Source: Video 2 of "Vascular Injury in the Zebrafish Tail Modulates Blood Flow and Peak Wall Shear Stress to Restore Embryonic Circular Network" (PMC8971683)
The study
The authors cut off the tail tip (about 100 µm) of zebrafish embryos at 3 days post fertilization (dpf), follow the trunk and tail vessels for 4 days, and test how blood flow, wall shear stress and Notch signalling relate to vessel regrowth.

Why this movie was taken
It belongs to the blood-flow imaging. The printed label reads "Gata1:ds-red, 6 dpf, unamputated", so at least the first and last frames show an uncut fish, the same age as fish 3 days after amputation. ds-red marks blood cells; vessel walls are not labelled in this channel. The display colours are not explained. Labels: DA, dorsal aorta; PCV, posterior cardinal vein; SeA and SeV, segmental artery and vein; DLAV, dorsal longitudinal anastomotic vessel; ECL, embryonic circulatory loop (arrow, caudal end). Frame interval and scale are not given. Unsure: the listed caption concerns an arterial (flt1+) network after amputation, which does not match these labels; files may be swapped, or other segments may lie between.

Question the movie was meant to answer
Where, and in what pattern, do blood cells move through the labelled tail vessels?

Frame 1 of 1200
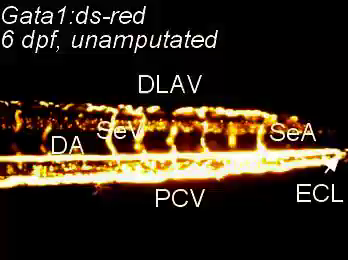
This is the closed blood circuit of a larval zebrafish tail. The heart drives blood tailward through the dorsal aorta, which turns back at the embryonic circulatory loop into the posterior cardinal vein. Segmental arteries carry a side stream up between the muscle blocks to the DLAV, and segmental veins drain it back to the cardinal vein. Gata1:ds-red marks mainly erythrocytes, so the vessels appear only where they hold cells. The uncut fish gives a baseline for the study's question of how flow and the shear stress it exerts on endothelium, together with Notch signalling, relate to vessel regrowth after the tail tip is removed.

The circuit looks intact and well filled. Erythrocytes form an unbroken column in the aorta out to the loop and a broad one in the cardinal vein, although saturation prevents comparing cell density there. The segmental vessels and DLAV hold clumps separated by gaps, as expected where narrow vessels admit few cells; a gap need not mean a missing vessel. Speckled signal between aorta and vein probably comes from the caudal venous plexus and its blood-forming tissue. The faint band below the DLAV, at about spinal cord level, may be autofluorescence. One frame cannot show direction, speed or pulsing.

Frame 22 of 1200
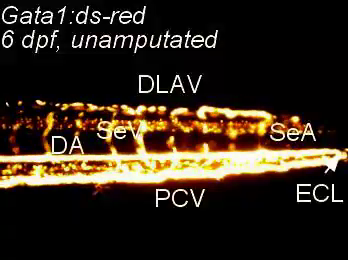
Blood is circulating through the segmental vessels, and the movie now gives direction. Beside the SeA label, the trailing end of an erythrocyte column lifts off the aorta toward the DLAV. In the next vessel headward a thick clump also climbs and another starts from the base, so both are arteries. Cells sink in the vessel at the SeV label, in the mid-tail drain, and in slow single files in the vessel just headward of the SeV, as in veins.

The SeV's tailward neighbour carries both directions. DLAV cells leave its top toward the SeV on one side and toward the mid-tail drain on the other, as from an artery, while a dimmer, slower clump sinks through the same place. Left and right vessels probably overlap here in side view. The mid-tail drain receives DLAV cells from both sides, so flow converges on it.

The clumps advance in bursts roughly every ten frames, probably the heartbeat reaching these small vessels. Vessels fill and empty within frames, so gaps mark passing plasma. The speckled band stays put, favouring autofluorescence. Saturation still hides motion in the aorta and cardinal vein.

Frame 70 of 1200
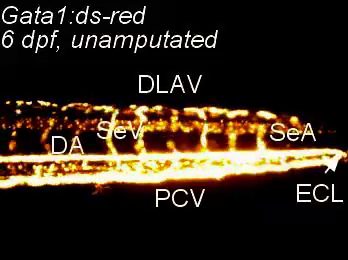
The segmental vessels keep passing blood, but erythrocytes reach them in uneven batches, so the busiest drain shifts from vessel to vessel. In the headward DLAV, a column gathers and bends down the vein at the SeV label, forming a continuous file toward the cardinal vein. By now its DLAV supply has broken into clumps while the vein is still filled, as expected when the tail end of a batch drains.

The mid-tail drain stays mostly filled, with cells converging on it from the DLAV on both sides. Its tailward feeder column has split into separate clumps. The SeA refills from the aorta, thins to sparse small cells and refills again, and several batches climb the vessel beside it.

Nearer the head, the second vessel passes a thick column from top to base, while slow files sink through the third. A few cells climb along the headward edge of the SeV against its main downward stream, probably in an overlapping artery of the other side.

Uneven sharing of cells and plasma at the aortic branches probably causes the batches; vessel remodelling need not be involved. Some cells between aorta and vein hold their places, supporting slow-moving or resident cells in the plexus.

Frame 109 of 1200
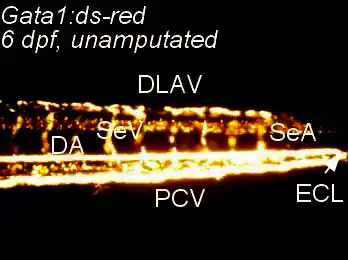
The system holds its flow pattern while erythrocyte batches keep moving through it. Nearest the head, a column enters a segmental vessel from the aorta, climbs and reaches the DLAV, and a second follows it, so an artery runs here. The next vessel tailward carries both a rising and a sinking stream, probably an artery and a vein of opposite sides overlapping. In the third, two single files sink steadily from the DLAV, as in a vein.

The vein at the SeV label completes a full cycle. Its column breaks at the top first and leaves a remnant near the base; then new cells turn in from the DLAV and refill it downward. These cells reach it from both sides: tailward along the headward DLAV, and headward from the top of its tailward neighbour. The neighbour's brighter stream therefore behaves as an artery feeding the SeV, although a slower clump also sinks through it.

The mid-tail drain keeps receiving cells, and batches keep climbing the SeA and the vessel beside it. This rapid refilling along unchanged routes supports uneven cell delivery, without vessel remodelling.

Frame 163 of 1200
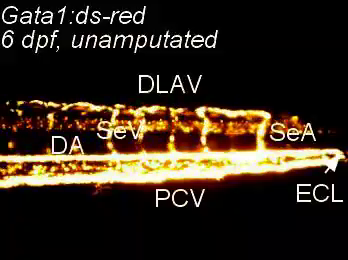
An unbroken file of erythrocytes now traces one complete side circuit: up the SeA from the aorta, headward through the DLAV and into the mid-tail drain toward the cardinal vein. The segmental vessel between them has almost emptied, but only after several batches climbed it from the base and plasma followed, so it is a second artery on this side of the drain.

The next vessel headward of the drain shows two crossing streams: clumps enter its top from the DLAV and sink to the base, while others climb through the same place. An artery and a vein of opposite body sides probably overlap there. The SeV's neighbour is similar, with a slow file sinking behind a faster stream that supplies the DLAV in both directions.

In the second vessel from the head, the trailing end of a full column lifts clear of the aorta and the column shortens toward the DLAV, supporting upward flow; at the same time a separate clump enters at its top and starts down. Cells in the third vessel sink. Routes stay fixed while cell content fluctuates, probably through uneven loading at branches.

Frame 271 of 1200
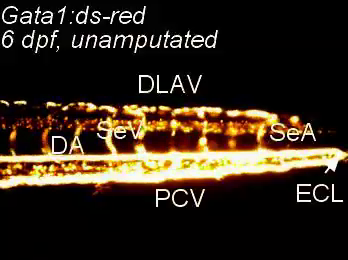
The headward tail carries blood both ways. The third segmental vessel is a vein: single files, then a thick column, enter it from the DLAV and sink slowly toward its base. The second vessel holds a descending stream along its headward side and an ascending one along its tailward side, the latter feeding the DLAV toward the SeV. Beside the SeV's main downward stream, single erythrocytes climb one after another along its headward edge, which suggests a thinly supplied artery lying over or under it.

Downstream, the vessel headward of the mid-tail drain again passes clumps from top to base, crossed by climbing ones. The SeA still supplies the mid-tail drain. The vessel between them lifts a thick column off the aorta, nearly empties and then loads again.

Arteries and veins are thus mixed along the tail, and several positions seem to show one of each. In wild-type larvae of this age, identities tend to alternate along one side, while opposite vessels predict each other only weakly (PMC6737902), so such overlap is expected. Other zebrafish work links arterial flow to Notch activation that protects arterial identity (PMC6294260); this movie shows only the resulting routes.

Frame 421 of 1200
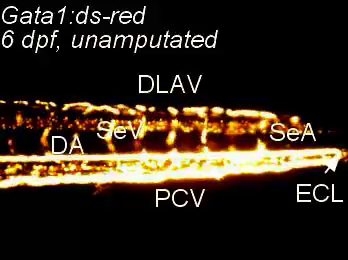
Circulation keeps its established routes, and the third headward vessel goes on draining. Its erythrocytes turn off the DLAV on the tailward side, bend down just below it and sink in single files, so it taps the DLAV stream that is heading for the SeV. Its cells move at less than half the speed of those in the SeV, so neighbouring veins carry blood at different rates.

The SeV's neighbour shows its arterial stream clearly. Its column lifts off as plasma enters from below, a remnant leaves through the top, and a new batch extends upward from the base; a dimmer clump meanwhile sinks beside it. Its cells then feed the DLAV toward both the SeV and the mid-tail drain. The vessel headward of the drain again carries crossing clumps.

The mid-tail drain stays nearly continuous, as expected with cells reaching it from both sides. Another thick column climbs the vessel beside the SeA. The SeA stays well filled until the end, when its middle clears with cells still at its base and in the DLAV ahead. That gap probably separates two batches.

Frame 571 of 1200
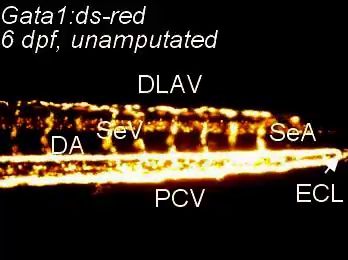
Blood keeps its routes, and by the end erythrocytes occupy nearly every segmental vessel at once. Vessels that looked sparse earlier are therefore open, and their emptiness reflected plasma between batches.

The third headward vessel gives the clearest venous sequence. A thick batch turns into it from the DLAV beside the SeV's supply, slides down as one column and reaches the base; more batches follow, then a pause, then another. The SeV loses cells twice, each gap passing from top to base, and refills from the DLAV. Its neighbour again combines a slow descending file with a stream that feeds the DLAV in both directions, so its filling and the SeV's are linked by supply as well as by chance.

The gap in the SeA moves upward and refills from the aorta. The mid-tail drain passes one clear gap, refills, and thins into clumps at the end. The vessel beside the SeA acts plainly as an artery: a thick column rises through it early on, and another extends up from the base and then lifts just clear of the aorta by the end.

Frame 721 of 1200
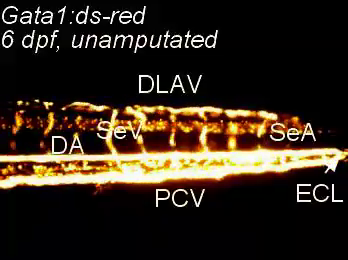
Blood keeps circulating by the same routes, with erythrocytes still arriving in batches. The SeA goes through repeated loading: it thins to scattered cells, holds some near its base, fills along its length, thins again, and ends with a column hooked into the DLAV above a nearly cell-free base. That fits upward flow, with plasma following the batch. The vessel beside it clears its thick column upward, then sends a series of smaller batches up from the aorta. The two vessels nearest the head also end with columns clear of their bases, but this one coincidence is weak evidence that their arteries load together.

The SeV draws on DLAV cells from both its headward and tailward sides; after briefly breaking up low down, it again reaches the base. The third headward vessel drains a series of small batches downward from the DLAV. The SeV's neighbour goes on feeding the DLAV on both sides while slower cells sink through it, and the next vessel tailward carries clumps in both directions. The mid-tail drain has recovered from its thinning, so that was a passing gap.

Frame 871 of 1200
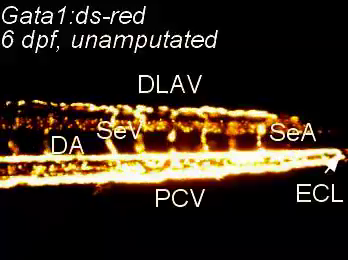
The aorta goes on loading the headward arteries in separate batches, each on its own timing. In the second vessel, a batch occupies the base, lifts clear and ends beneath the DLAV; another follows the same sequence. Other cells sink through the same place from the DLAV, so artery and vein probably overlap here. The vessel nearest the head has cells near its top while its neighbour's batch is still low, so the earlier coincidence between them was probably chance. Partitioning of cells and plasma at each aortic branch would explain this without changes in vessel diameter, which this label cannot show. Single files keep sinking through the third vessel.

The SeA refills to its base and stays well filled before thinning to clumps, so the earlier cell-free base was a passing plasma gap. In the vessel beside it, batches climb one after another, the largest as a thick column that then lifts off the aorta. The mid-tail drain stays mostly occupied, passes one clear gap and is more broken at the end. The SeV thins briefly and refills, while its neighbour continues to supply the DLAV on both sides.

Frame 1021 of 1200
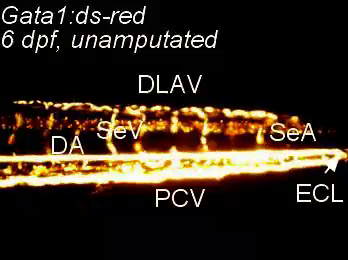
The veins keep draining the DLAV in discrete batches, and the venous stream just headward of the mid-tail drain repeats its cycle quickly. DLAV cells hook into its top and form a column with a thick leading end. The column sinks to the base, clumps follow, and another column forms above; at the end, upper-half cells are separated from a basal remnant. Smaller clumps climb through the same place, probably in an artery of the other side. The third headward vessel drains batch after batch, and the SeV breaks only briefly.

The SeV's neighbour empties along much of its bright stream as plasma rises through it, then refills, while slower cells sink beside it. Single erythrocytes also keep climbing along the SeV's headward edge.

The mid-tail drain refills and stays nearly continuous, so its earlier break was a passing plasma gap. The SeA remains well supplied until its column clears the base, with cells still filling the DLAV ahead. The vessel between them fills and empties repeatedly, each batch climbing from the aorta. The unchanged routes still favour uneven cell delivery over remodelling.

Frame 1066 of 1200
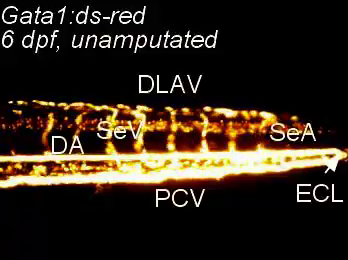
The vessel between the mid-tail drain and the SeA keeps working as an artery. Erythrocytes appear near its base, then at mid-height; a second clump enters below while the first is still higher up, and it too climbs. By the end, cells again occupy both base and middle. The mid-tail drain thus has two arteries on its tailward side, though the last step into the DLAV is too dim to follow cell by cell.

The SeA shows one full batch: cells load at its base, extend upward, clear the lower part and collect at the bend into the DLAV. The drain empties in its lower half while cells still hook into its top, then refills to the base. In the next vessel headward, a clump sinks from the upper half to the base and others follow, crossed by climbing cells.

Nearer the head, new batches leave the DLAV for the third vessel and begin to sink through it, while a single batch climbs beside the SeV. These short cycles along fixed routes again fit uneven cell loading, with plasma between batches.

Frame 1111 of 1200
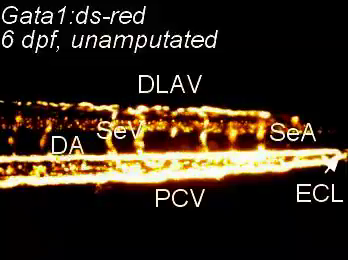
The artery between the mid-tail drain and the SeA delivers an especially full batch. A thick erythrocyte column fills its lower half, then lifts clear of the aorta as plasma follows. A second batch appears at the base and is also higher by the end.

The SeA reloads from its base and stays well filled, and the DLAV ahead of it ends as a continuous file reaching the drain. Despite that supply, the drain thins to a few low cells, reloads from the top, thins again and refills. The next vessel headward passes a short column downward, nearly empties, then carries separate clumps.

The SeV and its neighbour both break up at about the same time and then refill, the SeV from the DLAV. The third headward vessel passes its own thick batch in the opposite direction to an artery: the batch leaves the DLAV, its tail clears the upper part first, and the last cells sink away until the vessel is nearly empty. Routes stay fixed, so batch delivery remains the simplest explanation.

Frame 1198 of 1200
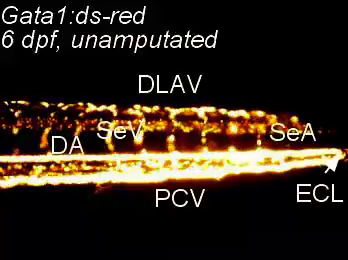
The tail ends the recording with the same circuit it began with. The SeA and the vessel beside it feed the mid-tail drain from the tail side. The arterial stream of the SeV's neighbour feeds that drain from the head side and the SeV from the tail side, and arteries nearer the head feed the SeV from the other direction. The third headward vessel drains too: it regains cells from the DLAV, and they sink through its upper half.

The SeV's neighbour again passes slow files to its base beside its faster supply stream. A thick clump climbs along the SeV's headward edge while the SeV itself drains, so opposite flows share this position throughout. The next vessel tailward goes from separate clumps to a longer file and back, with cells moving both ways.

The mid-tail drain stays well filled, then thins to scattered cells at the end as the SeA also thins. Cells still occupy the DLAV between them, so a plasma gap already ahead of those cells is a likelier cause than lost supply. The vessel beside the SeA ends with a batch lifting off its base.

Fixed routes with fluctuating cell content make a poor case for remodelling. Shear stress cannot be read from cell brightness alone.

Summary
The tail circulation runs as a fixed loop with side circuits. By known anatomy, the aorta carries blood tailward and turns at the ECL into the cardinal vein; saturation hides motion in both vessels. Segmental arteries lift erythrocytes to the DLAV, and segmental veins return them. From frames 1–22 the SeA and the vessel beside it rise, while the SeV, the mid-tail drain and the third headward vessel sink. Other positions carry opposite streams at once, probably left and right vessels overlapping: the two nearest the head, the SeV's neighbour, the vessel headward of the drain and, more faintly, the SeV's headward edge. By frame 163 one file links SeA, DLAV and drain. At frame 571 nearly every segmental vessel holds cells, so earlier gaps were mostly plasma. Cells advance in bursts every 10.4 frames, probably the heartbeat. Through frame 1198 routes stay fixed while cell content fluctuates, favouring uneven loading at branches over remodelling. Times are frame numbers because the interval is unknown.

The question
The movie answers most of this for the small vessels. In this uncut fish, erythrocytes occupy all the labelled vessels. Flow in the DLAV is divided into stretches whose directions hold from start to end. It runs tailward from the vessel nearest the head to the SeV, headward from the SeV's neighbour to the SeV, tailward from that neighbour to the mid-tail drain, and headward from the SeA to the drain. The SeV and the drain are thus each fed from both sides (frames 1–120 already show this), and the third headward vessel drains throughout (clearest at frames 423–455). Frames 281–293 show the SeV's neighbour loading from the aorta. Cells move about two to three times faster in the SeV than in the third headward vessel or the SeA. The pattern is intermittent batches separated by plasma, with largely independent timing among vessels. Direction in the aorta, ECL and cardinal vein is not resolved, and neither shear stress nor any amputation effect can be read here.

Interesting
1. The DLAV has two meeting points, at the SeV and the mid-tail drain, and a dividing point at the SeV's neighbour. Endothelium there may feel low or disturbed shear. The flow map is clear for the visible DLAV; the shear effect is speculative. Fast light-sheet imaging with a vessel-wall reporter and particle tracking, separating left from right, could map it across several fish.

2. Arteries load cells in batches that drift out of step. Branch geometry may divide cells and plasma unevenly, so cell content need not report flow. The batches are clear, their cause probable. Imaging plasma dye and erythrocytes together would separate plasma flow from cell supply. Lowering haematocrit by gata1 knockdown is an established test in younger embryos, though modelling suggests it also lowers segmental flow (PMC10721208).

3. Opposite streams share several positions. In wild-type larvae at this age, facing left and right vessels predict each other's identity only weakly (PMC6737902), so artery–vein pairs should be common. I am fairly sure of the two streams, less sure which side each lies on. Some cells between aorta and vein also seem to hold their places, perhaps resident blood cells. Optical sections with arterial and venous reporters would settle the first, and unsaturated imaging with photoconversion the second.

